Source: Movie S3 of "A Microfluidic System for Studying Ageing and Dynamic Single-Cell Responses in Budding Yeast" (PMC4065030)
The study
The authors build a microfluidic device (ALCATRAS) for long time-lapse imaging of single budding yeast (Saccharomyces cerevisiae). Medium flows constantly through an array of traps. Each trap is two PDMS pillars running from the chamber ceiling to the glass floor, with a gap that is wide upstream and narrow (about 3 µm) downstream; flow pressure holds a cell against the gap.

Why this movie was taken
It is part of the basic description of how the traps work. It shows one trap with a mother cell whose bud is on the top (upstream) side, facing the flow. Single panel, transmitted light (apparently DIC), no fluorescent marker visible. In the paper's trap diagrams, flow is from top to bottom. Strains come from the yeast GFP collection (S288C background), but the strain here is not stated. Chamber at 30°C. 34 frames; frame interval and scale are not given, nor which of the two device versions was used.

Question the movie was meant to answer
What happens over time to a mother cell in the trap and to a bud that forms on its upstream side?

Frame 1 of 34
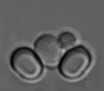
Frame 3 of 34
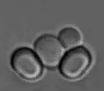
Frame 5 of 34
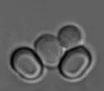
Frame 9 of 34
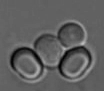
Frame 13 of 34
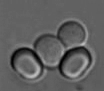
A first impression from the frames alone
Each bud seems to be held at a different height from the mother until separation, giving a label-free sign of release. Seen: both buds keep a bright outer rim and an interior darker than the mother's throughout growth. In a single step each then takes a dark upstream edge and a paler, mother-like interior, while the mother and the opposite pillar change little. The change comes after growth levels off and after outward sliding starts. After the first one, a new bud appears 2 to 3 frames later. Inference: the neck may hold the bud tilted out of the mother's focal plane until septum digestion frees it to settle. If so, the contrast change would time cell separation, though not cytokinesis, in unlabelled trap movies. The first release looks gradual (sliding in frames 14 to 18) and the second abrupt (about frames 31 to 33), so the speed of septum digestion or the load on the neck may vary. The notes record the rim change but do not develop the tether idea or the interior match.

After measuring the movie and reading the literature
Yeast buds change optical look around separation
In two trapped yeast cells, four growing buds each lost a bright optical rim within one or two frames at about the time three of them came loose, perhaps because the bud shifted slightly in height or tilt, though height was never measured.

What would settle the cause, a z-stack and a neck marker, does not exist for these single-plane, unlabelled movies. Bud height and the role of the neck are therefore untested.

The change itself is real. A yeast mother wedged between two pillars makes two buds facing the flow. Each grows dark with a bright ring, then abruptly loses it. A measure taken on every frame without outlining the bud picks out just two large falls, at frames 17-18 and 32-33, 19 and 22 grey levels against 7 for the next largest. Bud interiors rise from -3.0 to +2.1 and from -6.8 to +7.1, close to or above the mother's. Mother and pillars stay constant, so neither refocusing nor display scaling made it. The ring equal all round the bud is what weakens, as expected if the bud moves relative to the focal plane. Some darkness of very small buds fades smoothly and is a size effect.

The companion movie, one mother with downstream buds, gives a rim fall in 2 of 2 completed buds, one over two frames. There the bright rim then returns while the daughter is still in the trap, and the interior stays below the mother's. So a lasting mother-like look is not general. Fluctuation fits a moving cell better than a change of content, though shading could contribute.

In all, 4 of 4 buds from 2 mothers lose the rim, and 3 of 4 are then followed by a new bud and the daughter's loss. Against a clean release signal: sliding begins about three frames and one frame before the switch in the two upstream buds; the second of these is still beside its mother when the movie ends; and in the downstream cell the next bud is visible by the switch and could be pushing. The chamber, about 6 µm tall, leaves the larger bud about 0.6 µm by my inferred scale, so a strong tilt is unlikely. GFP stills are inconclusive: attached buds look dim in Fig 2C but clear in Fig 4A.

A height or posture change is the best explanation (0.65); neck release as its trigger is weaker (0.35). Comparing septum digestion speeds is not justified.

The source paper shows daughters being removed but, in the four figures and passages read, not this change. The nearest paper opened, on the same device, already says buds move in z and so change appearance. What is left as new is the abruptness near separation, in four buds.

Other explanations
1. Flow, contact or the next bud pushes a still-attached bud past a threshold (0.3). For: sliding first in 2 of 2 S3 buds; bud 2 switches at 12.15 px radius versus 14.4 with no proven release; in S2 the next bud or a neck change is visible by the switch in 2 of 2 events. Against: in S3 the next bud is first visible 2 frames after the first switch. This also moves the bud in z, so it overlaps with the best explanation and disputes only the tether. 
2. Shape or refractive-index change without z movement (0.25). For: daughter 1 elongates in frames 20-23. Against: one-step rim fall in S3; rim and interior fluctuate afterwards in S2. 
3. Pillar optics (0.05). Against: bud 1 moved about 5 px in frames 14-17 with little rim change, about 2 px at the switch. 
4. Global focus, scaling or splice (below 0.02). Against: mother and pillars constant. 
5. Size effect: explains gradual fading in small buds, not the step.

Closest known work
NEAREST, opened: PMC10371227 (BABY, eLife 2023), same device. Same: buds move more in z than mothers, changing brightfield appearance; cytokinesis sometimes seen as a darker neck; label-free cytokinesis timing, checked against Myo1-GFP. Left as new: an abrupt loss of the bud's bright rim near separation, in 4 buds of 2 mothers. 
PMC8579017, opened: label-free timing of daughter dissection by impedance, with bud swing and rotation; no optical contrast. 
PMC5943362, opened: z-position of yeast from one brightfield image; not mother versus bud. 
Search results only, not opened: PMC7968698, PMC9444243, PMC6181423.

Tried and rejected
Global focus or display change: rejected. Rise in the directional rim component: not robust to circle placement, dropped. Circle fits after the switch are unreliable. S4 and S5 as larger samples: too coarse. Permanent switch to a mother-like look: not upheld in S2. GFP stills as an independent focus test: inconclusive. Speed of septum digestion from gradual versus abrupt sliding: rejected, two buds, unknown interval, second event unfinished. Fixed delay to the next bud: not upheld, about 2 frames in S3 and about 0 in S2.

